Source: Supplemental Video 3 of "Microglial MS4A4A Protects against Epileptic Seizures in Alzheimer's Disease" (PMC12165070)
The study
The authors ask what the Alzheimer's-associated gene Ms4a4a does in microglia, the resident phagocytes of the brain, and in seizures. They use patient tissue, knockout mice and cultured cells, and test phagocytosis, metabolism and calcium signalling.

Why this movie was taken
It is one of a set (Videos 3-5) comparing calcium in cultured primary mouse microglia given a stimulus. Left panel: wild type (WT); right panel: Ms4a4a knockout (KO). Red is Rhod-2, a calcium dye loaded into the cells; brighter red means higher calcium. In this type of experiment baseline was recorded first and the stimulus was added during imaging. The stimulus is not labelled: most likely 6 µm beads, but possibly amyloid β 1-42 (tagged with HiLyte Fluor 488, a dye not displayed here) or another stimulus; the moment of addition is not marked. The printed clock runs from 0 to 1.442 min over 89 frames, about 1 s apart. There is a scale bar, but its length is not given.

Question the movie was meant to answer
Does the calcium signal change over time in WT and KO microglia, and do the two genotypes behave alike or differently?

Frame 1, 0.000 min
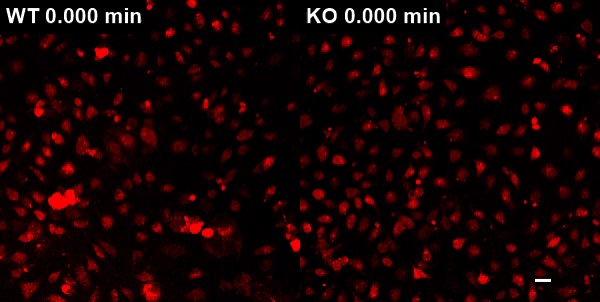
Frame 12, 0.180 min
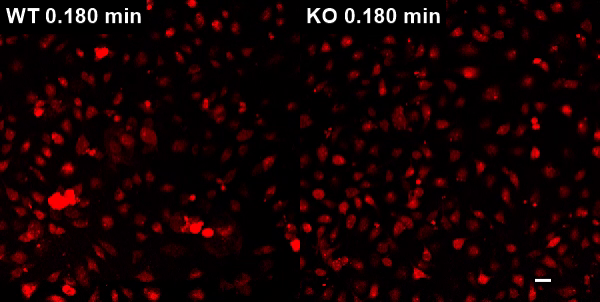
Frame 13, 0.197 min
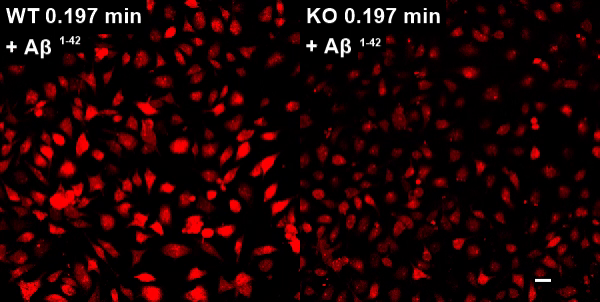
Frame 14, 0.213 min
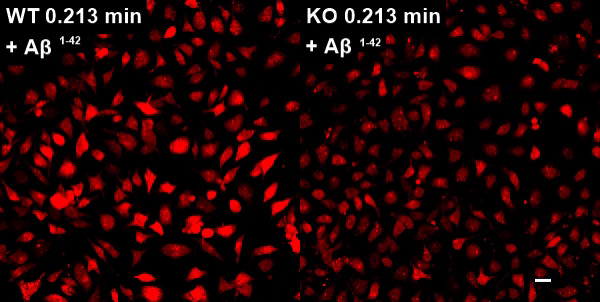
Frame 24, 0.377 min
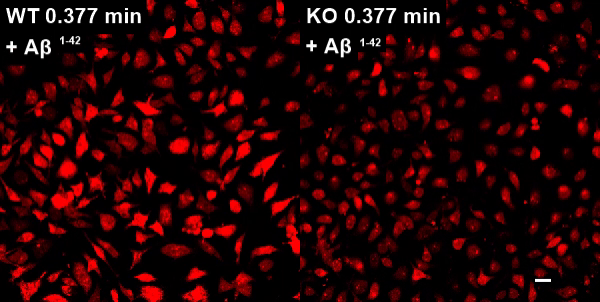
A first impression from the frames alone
The WT baseline and the WT response seem to sample different optical planes. Seen: in the frame of the jump, broad faint WT bodies vanish, blurred outlines become crisp, tapered processes appear, and cells show up where almost no signal was visible before. The change is weaker in KO. Calcium alone can brighten cells but should not remove faint ones. Inference: part of the 2.4-fold WT step may be cells coming into focus, so fold change over the pre-addition baseline could exaggerate the genotype gap. The later kinetics are less exposed to this problem.

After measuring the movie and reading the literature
Focus jump contaminates the instant calcium "response"
When amyloid is added, the picture of the normal cells appears to switch to a different optical slice at the same moment as it brightens, so this one-second jump, which carries nearly all of the difference from knockout cells, is not a clean calcium measurement.

First, what cannot be tested: the movie has no calcium-independent dye, z-stack or stage record, so the size and cause of any focus shift stay inferred. Everything below concerns one WT and one KO well.

The movie is meant to show that microglia lacking Ms4a4a raise less calcium when amyloid arrives. The gap arises almost entirely in one frame. In unsaturated cells total response differs strongly (2.0 vs 1.04, p=6e-9), but the rise after frame 14 does not (1.24x vs 1.40x, p=0.26). So what happens in that frame matters.

The first reader is right that it is not just a brighter version of the previous frame. In WT, broad faint bodies vanish, haze goes black and tapered cells appear. Eighteen of 141 WT cells lose over a fifth of their signal, against none in a control frame and 5 of 167 in KO. Image similarity falls to 0.82 without sideways movement. Calcium brightens a dye; it does not replace one set of structures with another.

Scan lines show the order. Near the bottom of WT frame 12 the haze switches off within about four lines, and cells below already look different. Those 11 cells together gain only 7%, some dimmer and some brighter; the next frame adds 85%. This result goes against a mainly optical step, though the strip appears to be caught part-way through the change.

The new picture persists: of 16 stepping WT cells that dim back to baseline brightness, 15 keep the post-step pattern. In KO the same test is even, 23 of 46, so a lasting structural change is shown only for WT; KO shows haze loss and a small step.

Washed-off debris, dye dilution or a pause may contribute, but none explains everything. A real calcium part is very likely: WT keeps climbing and then decays, KO has a slow hump, and amyloid-evoked microglial calcium is published. The jump is not general. PBS addition gives only an 11-16% bump without it, and bead addition shows a slower structural drift, in KO. The measured sharpening is small.

Fig. 5D plots the step as dF/F over the old baseline and the passages read do not mention focus. The conclusion is limited: the WT amplitude in this movie is contaminated by what is most likely a focal-plane change of unknown share. It does not show that the genotype effect is absent. The artefact class is known; only this instance is new.

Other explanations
1. Calcium alone, Rhod-2 filling the cytosol and revealing processes: explains new outlines, not 18 of 141 losing cells, 4-line haze loss or 15 of 16 persistence. About 5% alone; very likely as a component.
2. Loose cells or debris washed off: could explain the 9 of 141 cells that never recover and the vanished faint bodies, not changed outlines across the field. About 4% alone, 15% as contributor.
3. Dilution of extracellular dye: fits haze loss in both panels; too abrupt for mixing if lines span most of the 1 s frame (inference), and does not change structures. About 3%.
4. Gain or offset change: rejected by rank correlation and bidirectional changes. A pause or cut between frames 12 and 13 is not excluded (about 15% as an addition) and would also make the rise look instantaneous; a frame-boundary splice alone does not explain the transition inside frame 12.
5. Mechanically evoked calcium: PBS bump is only 11-16% and brief; cannot explain losses.

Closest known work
PMC7318612 (opened at passages), nearest: axial shifts cause false intensity changes in single-plane activity imaging and are corrected with a calcium-independent channel. Same artefact class; differs in being in vivo two-photon synapse imaging. What is left as new is only that this specific published movie, at its decisive frame, shows it. PMC5639602 (opened at passages): bath Abeta1-42 gives a robust calcium rise within 1 min in human fetal microglia, back to baseline within 2 min; supports a real calcium part. PMC8322158 (abstract only): ratiometric sensors mitigate motion artefacts. A search for MS4A4A and calcium gave no other title or opening describing this test.

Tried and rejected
Lateral drift (<=0.1 px). Whole-field sharpness: not diagnostic. Gain change: rejected by rank correlation. Splitting the step with the frame-12 strip: gives +7% then +85%, but the strip is an intermediate state so no share is claimed. KO lasting plane change: not supported (23 of 46). "KO later rise larger than WT": not upheld (p=0.26-0.51). KO top-row overshoot at frames 14-16 (up about 19%, down about 9%): possible mechanical settling, unproven. Fig. 5D time axis (150 s) versus movie clock (87 s): noticed, not pursued. A check was a script that stopped on an error and was rerun as a check.

